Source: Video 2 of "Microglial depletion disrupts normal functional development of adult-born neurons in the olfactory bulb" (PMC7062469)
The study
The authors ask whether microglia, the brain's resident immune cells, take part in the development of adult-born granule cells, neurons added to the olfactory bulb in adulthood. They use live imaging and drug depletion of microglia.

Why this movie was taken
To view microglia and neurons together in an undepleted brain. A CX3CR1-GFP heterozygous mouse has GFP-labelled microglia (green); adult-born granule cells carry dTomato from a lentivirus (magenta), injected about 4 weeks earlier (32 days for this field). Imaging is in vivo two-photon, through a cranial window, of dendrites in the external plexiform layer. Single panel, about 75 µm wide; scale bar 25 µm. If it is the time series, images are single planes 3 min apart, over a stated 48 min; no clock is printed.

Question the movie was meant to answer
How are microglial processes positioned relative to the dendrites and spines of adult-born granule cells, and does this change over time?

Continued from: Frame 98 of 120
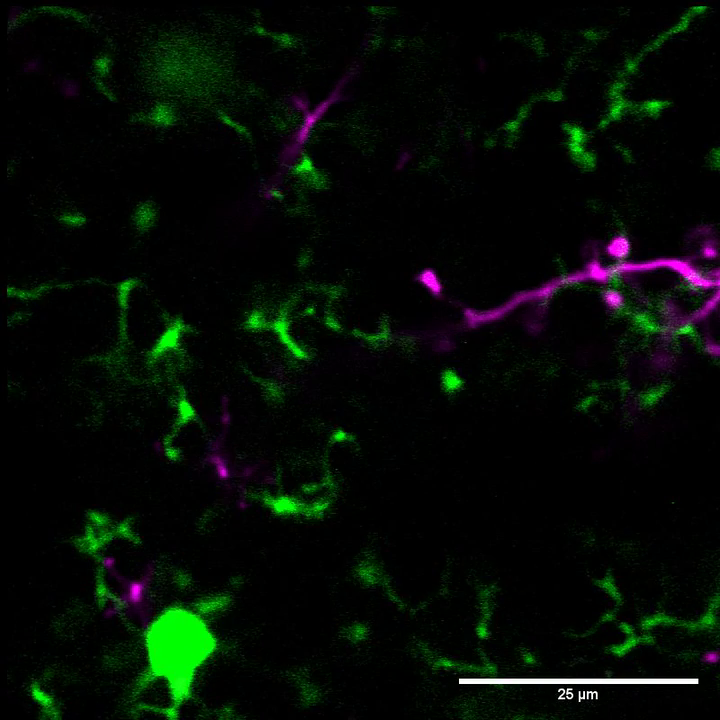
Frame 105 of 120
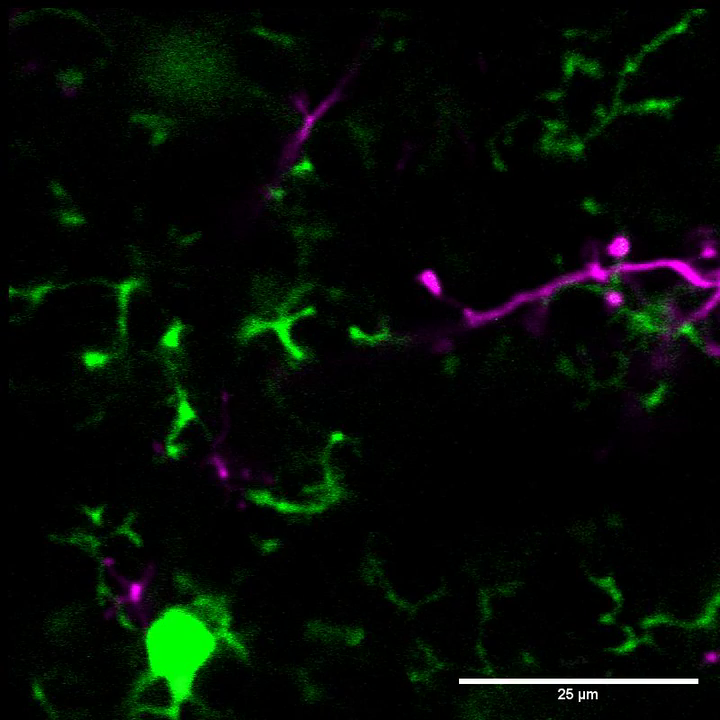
The microglia leave the bulbous spine mostly uncovered while remaining in its neighbourhood, so the withdrawal there appears to be redeployment of processes rather than general retreat. Over probably 3 min, the spine head and the one below keep their form, and the dim strand across the neck and one side of the head persists as its continuation above fades. A separate GFP-labelled fragment appears about 5 µm from the head, and the patch beneath the lower spine persists.

In the arbor beyond the small dTomato neurite, the swollen lower branch slims and spreads into a smooth process whose brighter end lies against the neurite's faint side branches. Cytoplasm has probably moved from the swelling toward that end. The long beaded process instead gains a bright bulb about 2 µm wide near the foot of its descending leg.

Other reaches fail: the arm at the spiny dendrite's fading end separates again from the fragment there, so that link was brief, and the bulb beneath nearly disappears by retracting or leaving the plane. The in-focus soma replaces its stubby protrusion with a broader, looped fringe and a thin twig. GFP signal strengthens again at the upper dendrite's lower end, suggesting another revisit.

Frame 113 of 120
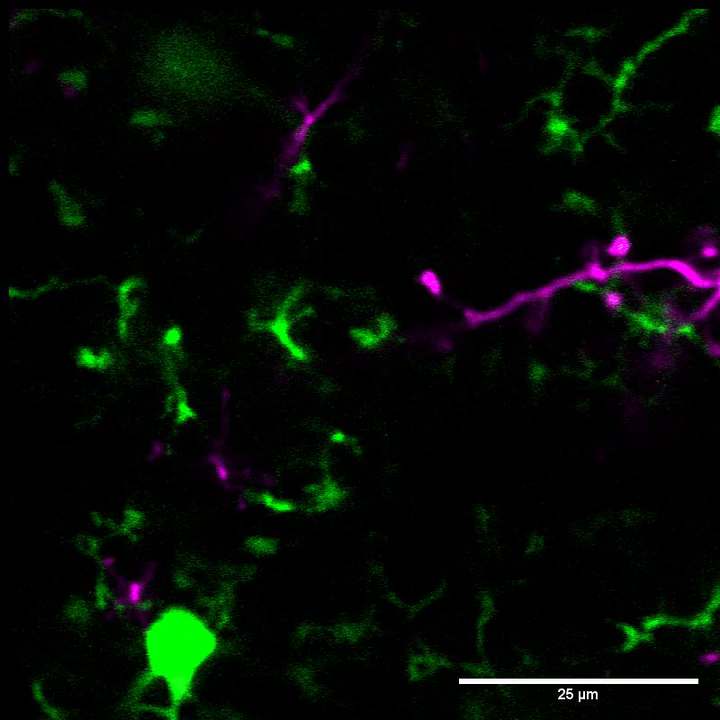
The microglia build up again just above the bulbous spine while giving up other positions, so the site has been sampled without a clear gap. Over probably 3 min, the fragment above the spine broadens and the faint GFP-labelled strand strengthens just above the head, while its overlap on the head stays dim and narrows to a small spot. Another strand brightens along the dendrite's underside near the lower spine. Both spines persist, so this shift shows no removal.

The leg of the long beaded process near the small dTomato neurite loses its lowest 4 µm or so, leaving a dim dTomato spot beside it uncovered. In the arbor beyond that neurite, the smooth process thins in its middle and splits into two bright parts, one still close to the side branches; cytoplasm may have drained toward both ends, or the middle left the plane.

At the spiny dendrite's fading end, the isolated fragment curls into a thicker hook. The in-focus soma's looped fringe fades by about half and its twig is lost, so these protrusions are short-lived. The upper dendrite loses its lower GFP spot, so that revisit was brief.

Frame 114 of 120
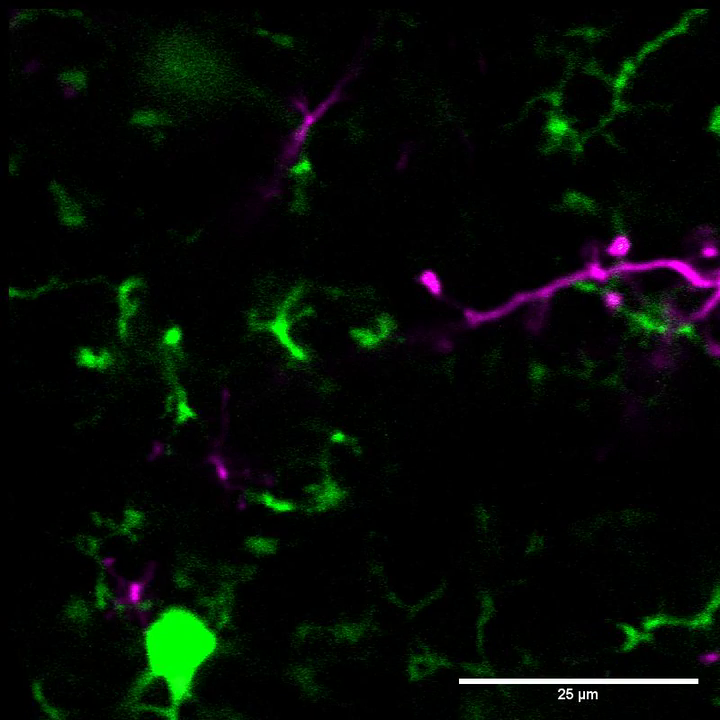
The microglia and granule cell dendrites show no change here, and this stillness is not evidence that surveillance has paused. Microglial twigs rearranged in every earlier interval, yet now even the faintest GFP-labelled strands, including the one just above the bulbous spine, match the last view in detail. This is the same image held on screen, with no new biological time.

The spacing fits: 48 min at 3 min per image gives 16 images, or about 7.5 movie frames each, which are the steps at which changes appeared. That supports the time-series reading and makes this the last image, about 45 min after the first. The movie leaves open whether the strand still lying on and above the bulbous head will withdraw fully or become another lasting association, while both spines there remain present.

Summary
Surveying microglia move fine, probably actin-driven processes through the external plexiform layer while their cell bodies stay put, repeatedly sampling dendrites of adult-born granule cells. The movie behaves as the 3-min time series: 16 distinct images over 45 min, all at nearly the same depth. In every interval, twigs extended, withdrew or swelled, at up to roughly 1-1.5 µm/min, while several main branches kept their positions. Slight focal drift probably exaggerates some changes.

At the bulbous spine, a process lay near the base from 0 min, and a second twig briefly flanked the head at 12 min. From 15 min a strand crossed the dendrite from beneath; it reached the head's lower edge at 21 min and overlapped the head strongly from 24 to 36 min. By 39 min the overlap had dropped to about a quarter, but a thin strand remained on the head to the end. Processes also revisited the dendrite's fading end, the upper dendrite and the dTomato spot near the soma. The neuron changed too: a hook about 2 µm long grew at the dendrite's fading end from 9 min, shortened from 24 min and was nearly gone by 36 min. The main dendrite and its bright spines persisted.

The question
The movie answers partly. Microglial processes lie beside dendritic shafts, near spine bases and over one spine head, while other spines have no process nearby. Their positions change: many encounters last one or two sampled images, but strong overlap with the bulbous head spans five. Frame 1 shows a process near the spine base, frame 30 flanking twigs, frame 53 arrival at the head's edge, frames 60-90 strong overlap, and frames 98-113 a dim residual strand. Frame 114 repeats the last image. In cortex, microglia-spine contacts of about 5 min [PMC6220592] and of 5-50 min [PMC2970556] have been reported, so this encounter is within known bounds.

Two-photon resolution cannot prove membrane contact, and single planes miss processes above and below. The movie shows no spine removal. The bulbous head's outline is slightly smaller late on, but the nearby shaft also dims, so shrinkage is not established. It cannot test whether microglia alter synapses or target spines rather than meeting them by chance; depletion work in this system finds less spine formation and elimination without microglia [PMC5734876].

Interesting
1. The granule cell makes two small protrusions without visible microglial contact in this plane. The hook at the dendrite's fading end grows to about 2 µm and retracts (frames 23-83). The detached-looking head, which a thin neck joins to the dendrite at that place in the companion z stack, broadens from frame 45 and bears a point of about 0.7 µm, clearest in frames 60-83. Neither appears at neighbouring depths in the stack. Spine-head filopodia are known in adult-born granule cells [PMC5013674], and microglial contact can precede filopodia in developing cortex [PMC5007295], but the nearest microglial tip stays about 4 µm from the hook in frames 45-53. Moderate confidence in the events, low in the cause. Faster z stacks, with glutamate uncaging or microglial depletion, could test it.

2. Some branch points persist while their twigs turn over, notably the bright shaft between the long beaded process and the dendrite (frames 1-114). Stable cytoskeleton or local adhesion could anchor them. Moderate confidence in the persistence, low in the cause. Microtubule and actin reporters, with vessels and astrocytes labelled, could test it.

3. The microglial arbor above the bulbous spine expands abruptly at frame 60, in the same image as the first strong overlap with the head: its area in the plane goes from 2-10 µm² before to about 25-34 µm² afterwards, and a branch extends to about 9 µm from the head by frame 98. This could be growth toward local signals, ordinary surveillance, or entry into the plane; the dendrites show no matching shift in depth. Low confidence in the cause. Volumetric imaging with calcium recording could separate these, comparing P2Y12 blockade, which affects directed growth, with THIK-1 blockade, which reduces surveillance [PMC5783715].

